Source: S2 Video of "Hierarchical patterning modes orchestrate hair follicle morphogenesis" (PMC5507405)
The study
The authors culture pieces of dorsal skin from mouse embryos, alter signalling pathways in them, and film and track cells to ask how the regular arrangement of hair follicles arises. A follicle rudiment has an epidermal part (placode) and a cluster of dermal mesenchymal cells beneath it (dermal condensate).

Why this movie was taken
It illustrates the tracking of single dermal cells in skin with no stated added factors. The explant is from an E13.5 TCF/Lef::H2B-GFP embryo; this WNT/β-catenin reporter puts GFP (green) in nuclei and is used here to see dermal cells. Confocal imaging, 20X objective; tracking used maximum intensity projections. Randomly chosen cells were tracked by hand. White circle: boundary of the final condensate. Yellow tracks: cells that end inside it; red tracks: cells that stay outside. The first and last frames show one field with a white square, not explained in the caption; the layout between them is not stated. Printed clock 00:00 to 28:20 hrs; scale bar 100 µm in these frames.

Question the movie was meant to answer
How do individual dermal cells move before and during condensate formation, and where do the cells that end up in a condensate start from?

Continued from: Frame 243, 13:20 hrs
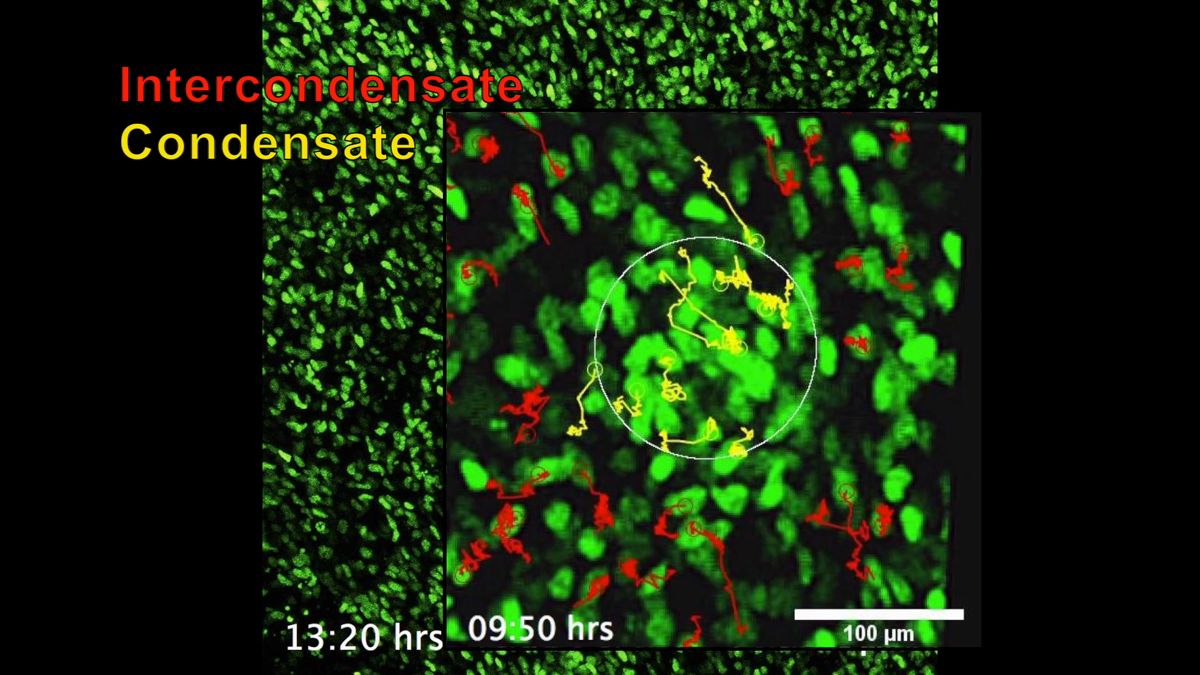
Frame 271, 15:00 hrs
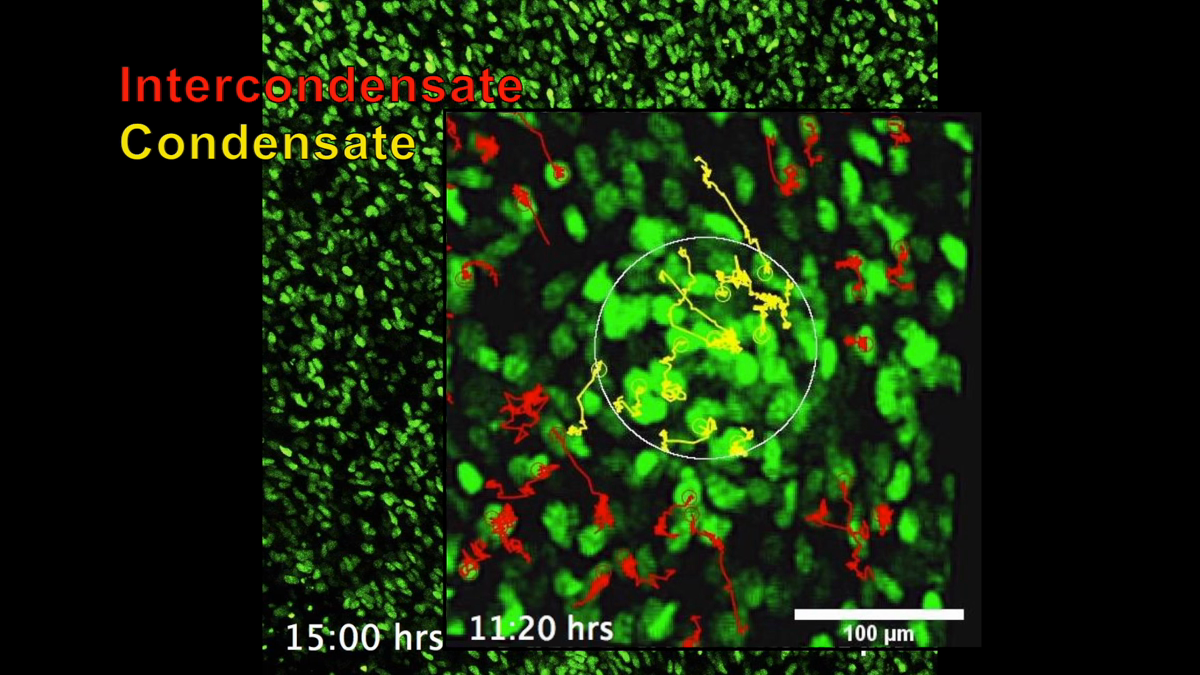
The young condensate is gaining cells while staying fluid inside. The upper outside member crosses the final boundary by about 10:00 on the tracking clock, then wavers there instead of heading straight for the centre. The deep cell, already out of its loop, climbs farther toward the centre, mostly between 10:20 and 11:00. One of the right-hand pair steps about half a nuclear length after 11:00, but mostly alongside the rim, so it gains little inward. The left recruit stays on the boundary, and the central and lower members only jitter.

The intercondensate cell running at lower left continues until about 10:20, but passes alongside the circle and ends hardly nearer its centre; another on the right also moves sideways. Sustained inward progress thus still separates the groups better than distance crawled.

More nuclei now occupy the upper left of the circle, yet the central crowd reshuffles and gaps persist. Probably attraction is gathering cells while adhesion is still weak enough for neighbour exchange, though projection overlap blurs how tightly they pack.

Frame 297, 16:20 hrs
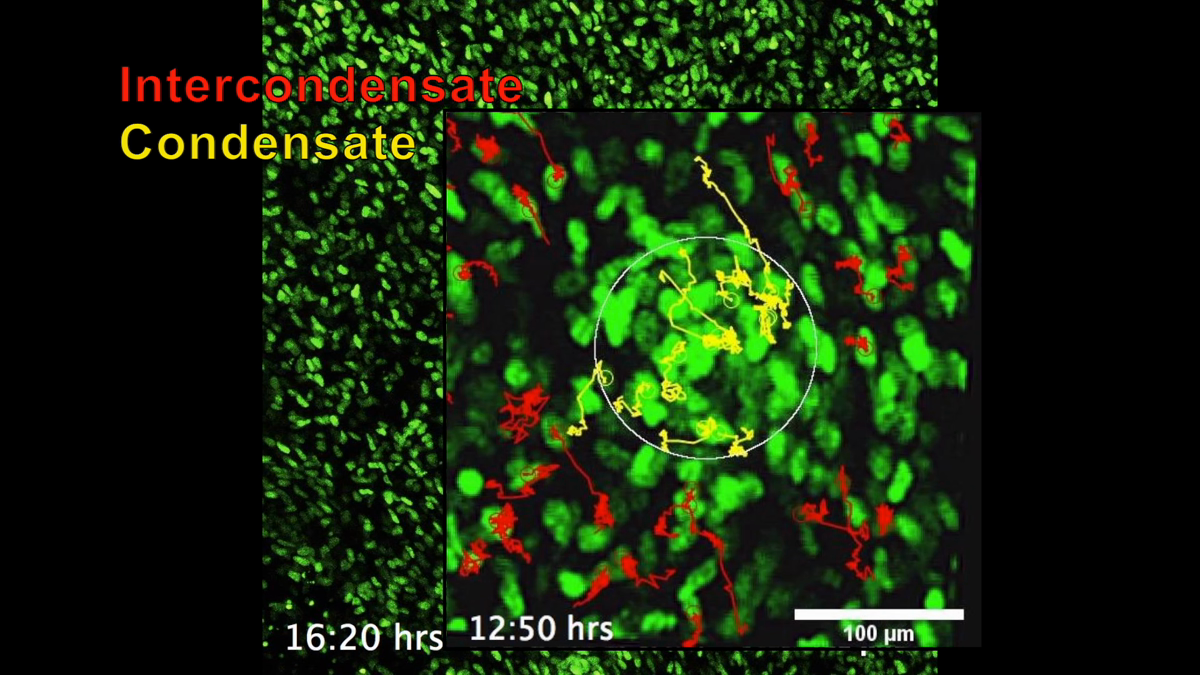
The condensate has now drawn in both outside recruits and is consolidating, though its cells are still not locked in place. The upper recruit waits just inside the boundary until about 12:20 on the tracking clock, then jumps roughly a nuclear length inward and stops beside a member of the right-hand pair. The left recruit edges just inside the opposite boundary. One of the two lower members, long settled at the rim, moves inward by about two-thirds of a nuclear length, starting near 11:30, and comes to rest beside the other. Central and deep members mostly jitter, and the right-hand member slips slightly outward, then back along the rim. Halting beside other members fits contact adhesion adding to attraction, although their meeting could be overlap in depth.

Intercondensate cells keep crawling: one at upper right steps about a nuclear length down toward the circle's level late on, while others shuffle or drift away.

Nuclei now fill the centre more evenly, and some along the upper left lie in an arc following the boundary. They may be wrapping around the cluster as it packs, but untracked cells and projection leave this uncertain.

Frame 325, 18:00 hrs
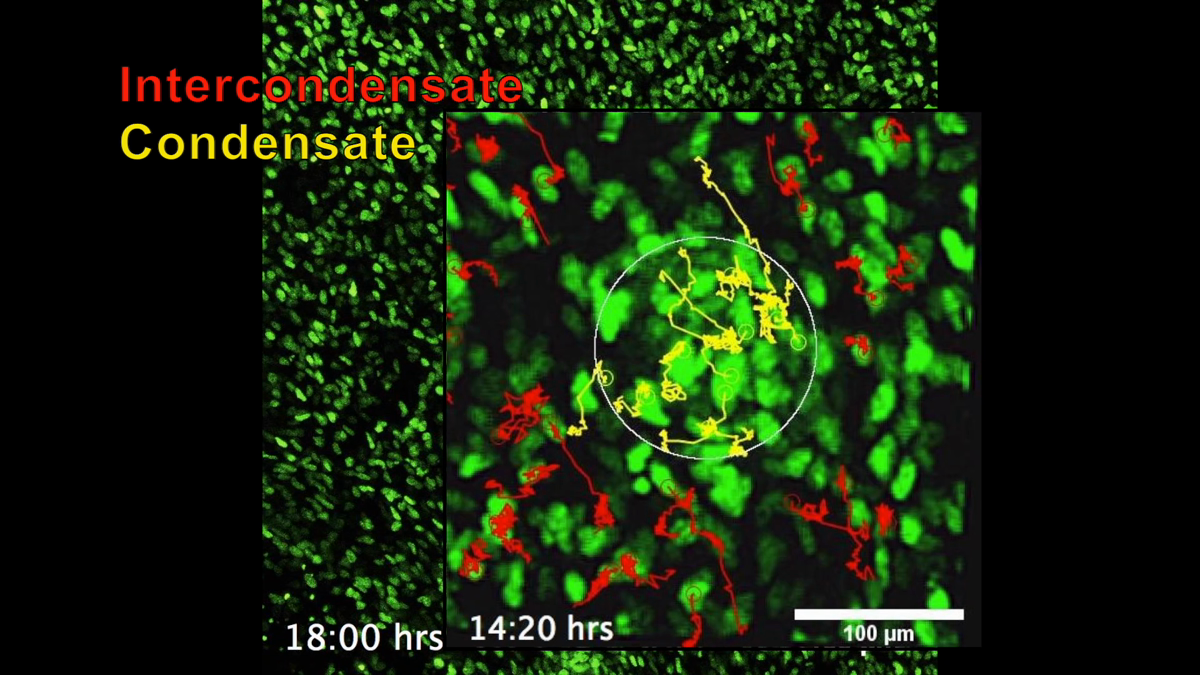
The young condensate is still remodelling from within: its cells trade positions and are held as a group rather than locked in place. One of the two central members, long settled, leaves its spot after about 13:20 on the tracking clock, moves down about a nuclear length by 13:50 and slows. One of the two lower members, whose markers had overlapped, then climbs inward a similar distance from about 13:40 to 14:20 and halts close by. A member of the right-hand group meanwhile slips outward by about a nuclear length, mainly from 13:20 to 13:50, yet stalls before reaching the boundary.

Retention at the centre is therefore loose rather than fixed. Attraction probably keeps the members together while weak adhesions let them slide past one another, although overlap in depth may mimic contact. The left recruit barely moves.

Intercondensate cells still crawl: one below the circle steps sideways and another moves up toward it without entering. Nuclei now spread through more of the lower and right side of the cluster, but gaps remain.

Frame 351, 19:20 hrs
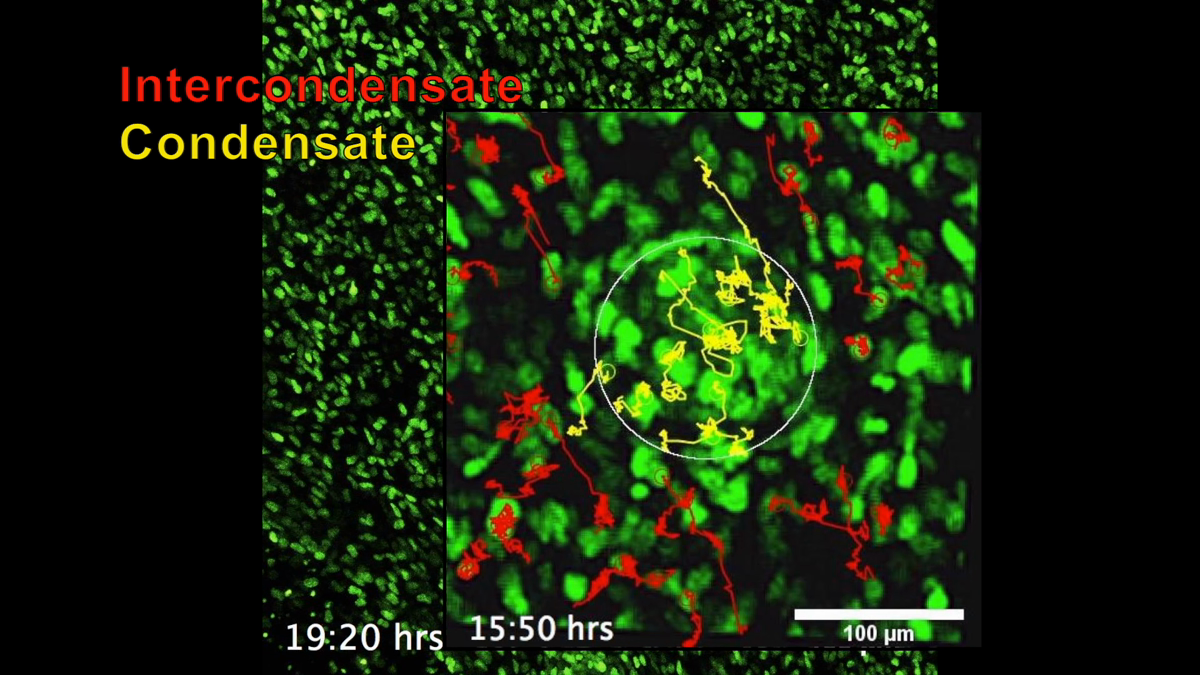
The condensate is holding its members while letting them roam within it. The central member that had dropped away turns back and is close to its old place by about 15:00 on the tracking clock. The other makes a short loop up and right, and returns by about 15:30. Return after excursions fits continuing attraction, probably with adhesions that break and re-form, though random wandering in a crowded space could also bring cells back. The lower member keeps its inward gain, and the right-hand member that slipped outward stays stalled inside the boundary.

Outside, the mesenchyme is still both migrating and dividing. An intercondensate cell at upper left runs nearly two nuclear lengths toward the cluster, mostly from 14:40 to 15:10, but stops some 15 µm short of the boundary. The tracked cell beside it divides at about 14:50, separating into two compact nuclei. In other work, condensate cells leave the cell cycle while interfollicular cells keep cycling (PMC6107334), but one division cannot show that contrast here.

The condensate's lower right now looks packed with nuclei, and more lie along its upper rim, perhaps marking a firmer edge. Projection still hides true contacts.

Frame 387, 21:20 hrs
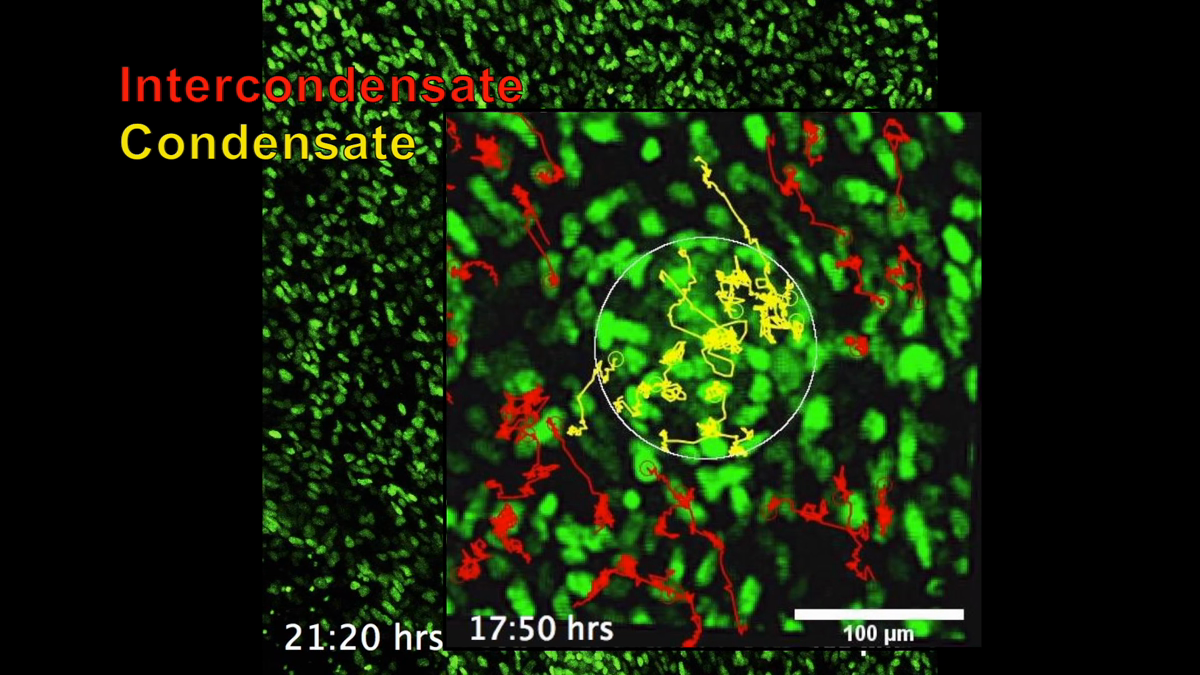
The condensate is holding its members while some still roam inside it and cells outside keep travelling. The clearest inside move belongs to one of the right-hand group, which travels about a nuclear length along the upper-right rim by 16:40 on the tracking clock, then comes back by 17:50 without crossing the boundary. The left-boundary member steps inward by about half a nuclear length, mostly between 16:20 and 16:50, toward the area the deep cell had been circling. The left recruit edges slightly farther in, the central and lower members mostly jitter, and none leaves.

Intercondensate cells go farther. One at upper right slides sideways past the cluster by about 16:20 and then nearly stops; another farther up and right runs down about two nuclear lengths by about 17:20, and neither joins. Both groups can still crawl, so confinement of the members probably reflects attraction plus adhesion and crowding, rather than lost motility.

Nuclei now fill most of the circle, rounder and more separately visible than before, while several elongated ones outside the upper rim lie roughly along its curve. That may be an outer layer forming around the cluster, though a depth shift could also change this appearance.

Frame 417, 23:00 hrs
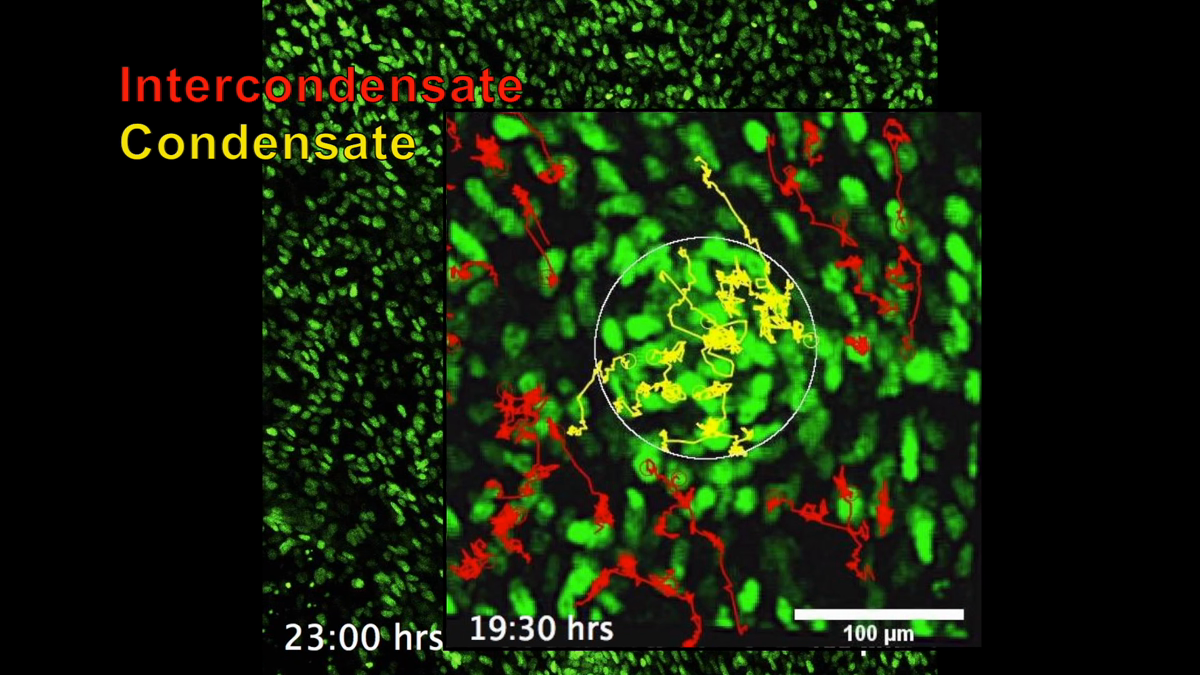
The condensate now stands out more clearly from the surrounding dermis while staying loose at its edge. Nuclei crowd most of the circle, and elongated ones at its lower right curve along the rim, extending the possible outer layer beyond the upper side. Packing and adhesion probably shape this arrangement, though depth shifts could contribute.

Members make only modest moves. The left recruit gains a little more ground inward by about 18:40 on the tracking clock, while the right-hand member that had stalled creeps outward about half a nuclear length and sits almost on the boundary by 19:10. The deep and lower members jitter. Inward attraction is therefore not uniform, and retention at the rim is still imperfect.

Intercondensate cells remain motile: a different cell on the far right runs down by over a nuclear length, passing alongside the cluster, and an upper-right cell steps out, then turns back after about 18:50. Neither joins, which again separates motility from membership.

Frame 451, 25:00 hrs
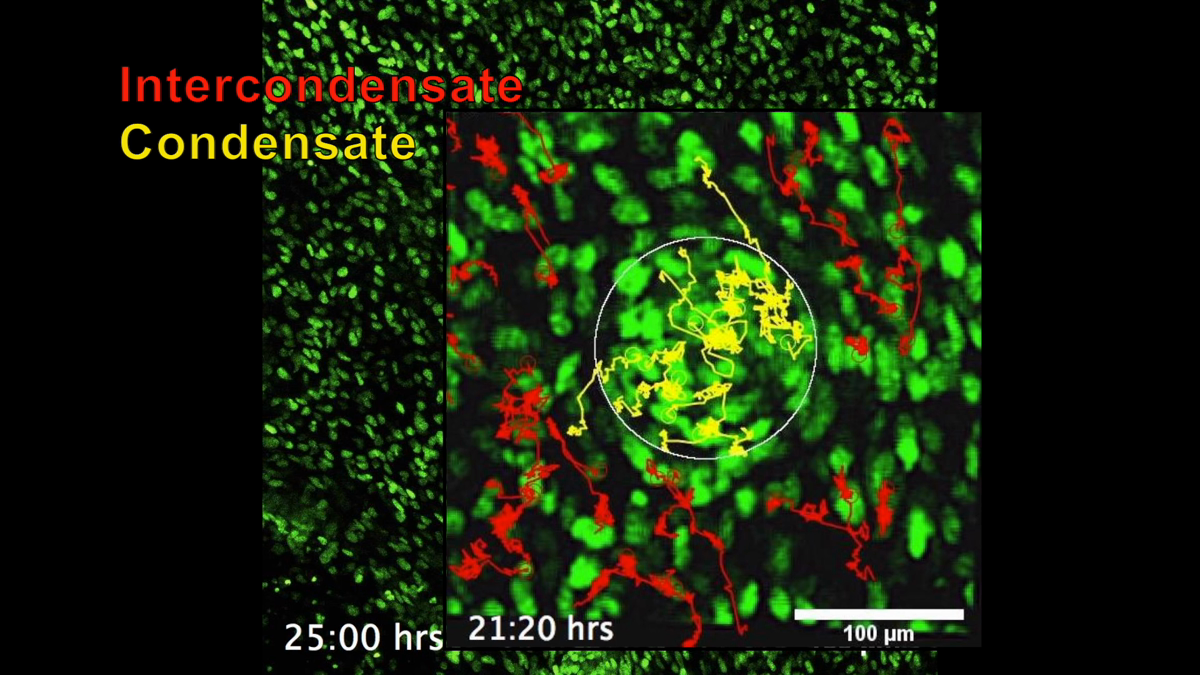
The condensate is keeping its members even at its edge. The right-hand member that had crept to the boundary turns back and moves inward by more than half a nuclear length, gradually from about 20:00 to 21:00 on the tracking clock. Its return shows that imperfect retention at the rim did not mean escape. Continuing attraction or pull from adhesive neighbours could bring it back, though a chance reversal would look the same.

Exchange inside continues, and its largest move is along the rim: another of the right-hand group travels about one and a half to two nuclear lengths from the right side to the top of the cluster between about 20:10 and 21:20. The lower member gives up some of its inward gain, sliding nearly a nuclear length toward the lower left, mostly from 20:00 to 20:20, while one central member steps upward. The left recruit barely moves.

Intercondensate cells still crawl: one at lower left retraces about one and a half nuclear lengths of its earlier path, while the far-right one stalls, and none joins. Nuclei along the lower rim now lie more clearly along its curve, supporting an outer layer wrapped around a fluid core, although blur and overlap in depth limit this reading.

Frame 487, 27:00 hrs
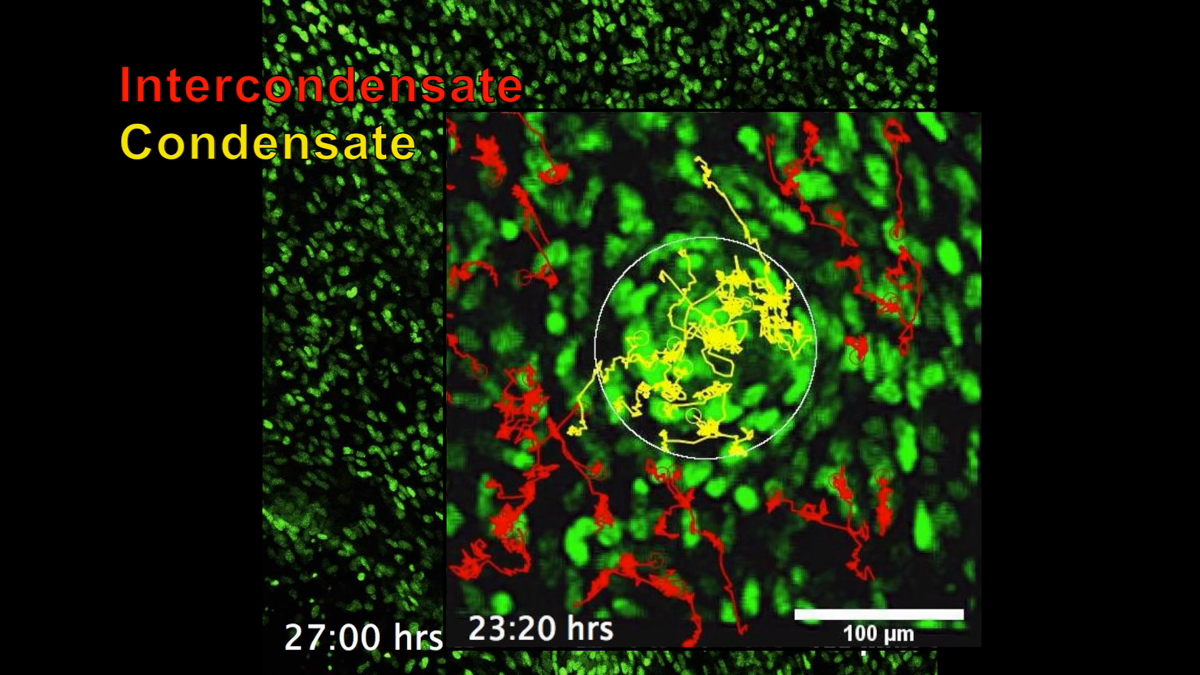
The condensate is keeping its members while they still mix inside it, and its outer layers become more ordered. The largest move belongs to the right-hand member that had travelled to the top of the cluster: from about 21:30 to 22:40 on the tracking clock it carries on over the centre and comes down to its left, about two nuclear lengths, then settles. A cell can therefore cross from one side of the condensate to the other without leaving it, as expected if attraction or adhesion to any member holds it rather than one fixed neighbour.

Other members shuffle within limits. One lower member that had stayed near the rim slides sideways by over half a nuclear length from about 22:40 to 23:20, while the other keeps its place. The left recruit drifts only slightly, and the right-hand member that had returned inward stays inside, supporting retention at the rim.

Nuclei at the lower right appear slimmer and lie along the curve of the boundary, and elongated nuclei beyond the upper right run roughly parallel to it. This fits cells wrapping around the cluster under packing and adhesion, although a depth shift could reveal a different layer. A lower-left intercondensate cell runs up toward the cluster by at least two nuclear lengths but remains just outside, so proximity alone does not make it a member.

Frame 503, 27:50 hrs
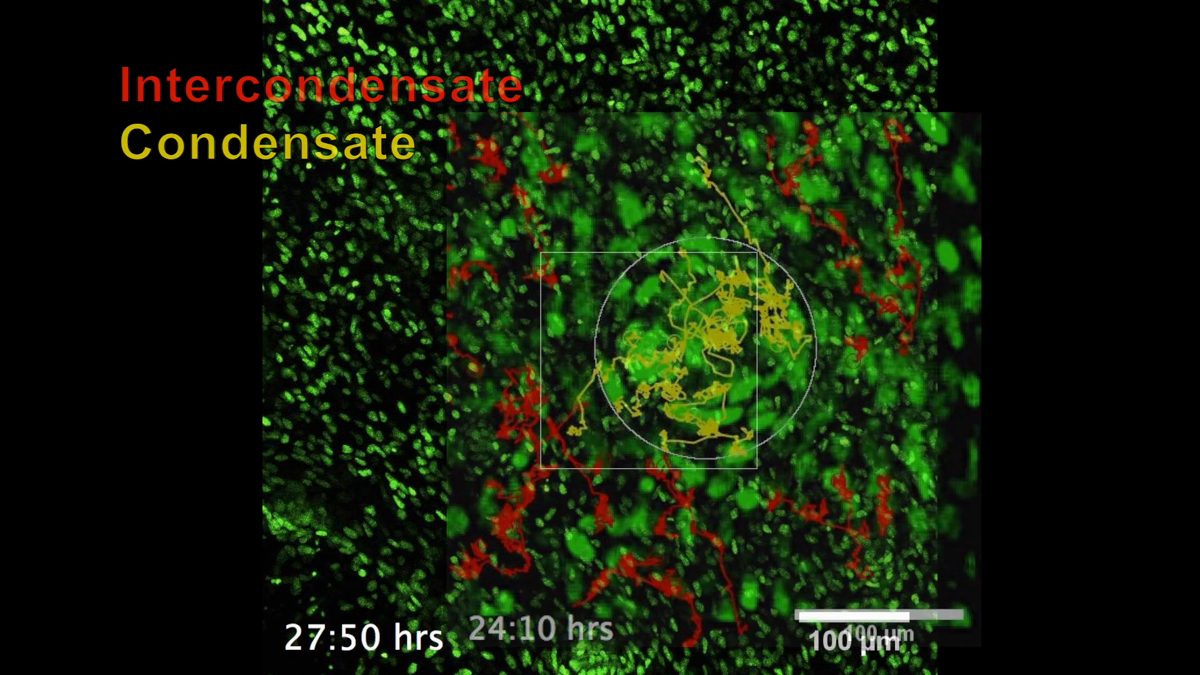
The condensate now keeps its membership while its cells stay mobile within limits. In the last 50 minutes of tracking, ending near 24:10 on its clock, the lower member that had just begun sliding slips slightly farther left, the other members jitter, and none crosses the boundary. The lower-left intercondensate cell still waits just outside. The slim nuclei along the lower-right rim keep their curve, which supports a lasting outer layer.

The completed tracks answer the origin question for this sample. Nine of eleven members began inside or at the final boundary, and the two recruits started about 50 and 55 µm from its centre, less than one condensate diameter. Their paths were tangled, with inward gain in bursts, while intercondensate cells covered comparable or longer distances without joining. This fits local capture of wandering cells, probably through short-range attraction plus adhesion, though members were defined by where they ended.

The small nuclei now speckling the cluster belong to the wide field fading back in, not to cell division or invasion.

